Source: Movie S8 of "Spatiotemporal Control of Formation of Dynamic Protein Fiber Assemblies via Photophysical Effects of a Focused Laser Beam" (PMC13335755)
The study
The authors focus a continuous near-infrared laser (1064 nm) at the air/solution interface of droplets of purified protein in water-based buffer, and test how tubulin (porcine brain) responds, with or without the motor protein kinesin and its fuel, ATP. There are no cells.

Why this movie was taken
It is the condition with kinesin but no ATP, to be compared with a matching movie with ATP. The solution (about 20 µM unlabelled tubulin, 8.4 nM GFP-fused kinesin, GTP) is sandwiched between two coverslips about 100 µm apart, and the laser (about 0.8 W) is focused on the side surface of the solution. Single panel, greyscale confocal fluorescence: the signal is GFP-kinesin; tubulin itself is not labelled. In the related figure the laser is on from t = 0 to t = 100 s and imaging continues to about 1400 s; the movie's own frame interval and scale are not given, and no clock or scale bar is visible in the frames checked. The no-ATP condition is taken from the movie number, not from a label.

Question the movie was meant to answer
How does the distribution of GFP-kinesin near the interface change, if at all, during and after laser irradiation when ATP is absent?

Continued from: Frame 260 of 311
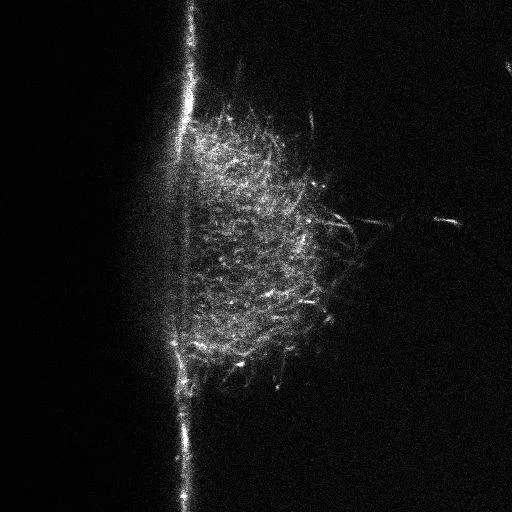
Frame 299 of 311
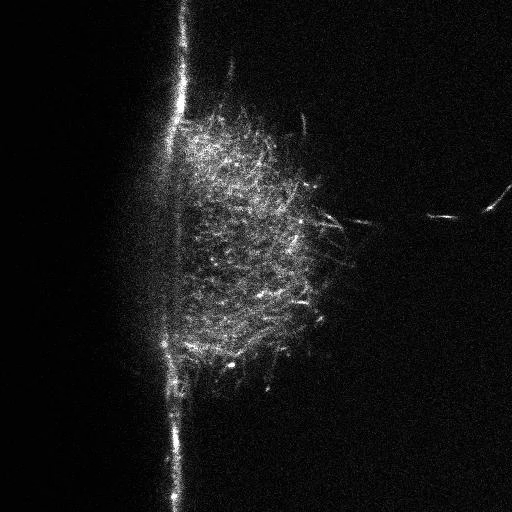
The kinesin-rich network remains an arrested, cohesive gel. Its depth from the surface line, main strokes, edge spot and upper fringe are essentially unchanged, and there is no visible contraction or release of GFP-kinesin into the bulk. Network and line move together toward the air side and partly return, consistent with view drift. The bulk-facing loop and the oblique strand beside it weaken and reappear before fading again, so they probably sway or leave the imaged slice rather than depolymerise.

Activity is confined to the bulk. A short, bent filament appears late beyond the distant streak, then within a few frames is seen as a longer, curved filament, its near end approaching the streak's outer end without resolved contact. Such rapid appearance favours a pre-existing kinesin-decorated microtubule or thin bundle drifting into view over growth. The streak itself tilts and gains only slightly in distance from the network, which still fits a loose tether.

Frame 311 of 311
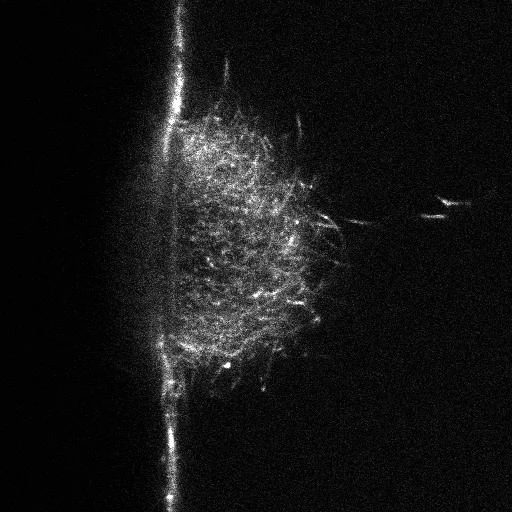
The kinesin-rich network ends the movie as an arrested, cohesive gel: its outline, concave face, internal strokes and marginal filaments keep their places relative to the surface line, and the small common shift toward the air side is probably view drift.

Only the bulk changes. The bent filament turns until it lies nearly in line with the distant streak, then slides past that streak's outer end toward the network, slows and ends alongside it, kinked, with a gap still visible. Its visible length flickers as parts leave focus, but it travels as one piece, so a pre-existing, drifting microtubule or thin bundle is far likelier than growth. Weak flow or thermal motion would suffice. The streak keeps its spacing from the network as its neighbour passes, which strengthens the tether reading.

Overall, apparently without ATP, GFP-kinesin accumulates with a filamentous network that outlasts its formation and shows no sustained contraction. Binding to long-lived microtubules probably explains this, though tubulin is unseen and kinesin walking can be judged only against the ATP movie.

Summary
GTP-tubulin can assemble into microtubules, and kinesin lacking ATP is known from other work to grip them without walking. Here GFP-kinesin is absent from the air/solution edge in the first two frames, appears as a haze at frame 3 and doubles in length between frames 5 and 13, probably gathered by laser-driven flow, heating or optical force. Much of the apparent jump in size by frame 18, and the shortening and regrowth over frames 18–25, come from changes of optical section: the filaments and length of frame 20 return at frame 25. From frame 25 a fan of fine striae sharpens, probably aligned microtubule bundles, and by frames 39–73 becomes a coarser, tangled mesh while the focus drifts. From about frame 105 to 311 the network stays arrested on the surface line, while its margins sway and loose filaments drift in the bulk. No clock is visible; if the frames evenly span the related figure's 1400 s, the interval is about 4.5 s, laser-off falls near frame 24 or 25, and the network outlasts it by roughly 20 minutes. Entanglement or crosslinks probably hold it together. In other work, microtubules bound to a rigor-kinesin surface shrink about 60 times more slowly (PMC3921467), which might help here, though this kinesin is scarce.

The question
Apparently without ATP, GFP-kinesin goes from nothing visible to a dense, filamentous body beside the interface (frames 3–31), then remains there with no sustained contraction, dispersal or visible release into the bulk (frames 73, 216 and 311). Accumulation and retention therefore do not seem to need ATP-driven walking, although the GTP present might support a little. The companion movie S9, unlabelled but probably the ATP condition, starts with a similar haze, then breaks up into thick, curved bundles around a small bright core. That contrast suggests that walking remodels the network rather than gathers it, but S9 also changes focus. The answer remains partial: laser-on and laser-off are unmarked, so "during" and "after" rest on assumed timing; section changes limit claims about growth and shrinkage, and bleaching limits brightness comparisons. Tubulin is unseen and the no-ATP condition is inferred.

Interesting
First, bundling is real, not just focus. The margins at frames 45–51 and 57–66 match sections glimpsed at frames 22 and 23, yet an almost smooth interior has become separate bundles there, fanning out from the concave face. Heat, flow or nucleation near the focus could set the alignment, and crowding could bundle without motors. I am fairly confident of the change but not its cause; polarised-light imaging with labelled tubulin, at varied laser power and without kinesin, would test it.

Second, the surface line is bright beside the middle of the body at frame 31 but falls to about a third or less of that contrast by frame 311, while staying bright above and below. The network may have captured or displaced surface-bound kinesin, or deformed the meniscus. However, the line partly brightens again when the section returns at frame 106, so focus explains part of it and confidence is low. Z-stacks, a surface-marking dye and reduced exposure would help separate these.

Third, one bulk streak moves outward as the section drifts (frames 73–105), snaps back when the section returns (106), then moves outward again to a plateau (177–311). It is probably one cut through a long, oblique filament rooted in the network, as the filament jutting from the bulk-facing edge at frames 39–66 suggests. Confidence is moderate; labelled tubulin with fast z-stacks, or gently pulling the streak with optical tweezers, would test it.

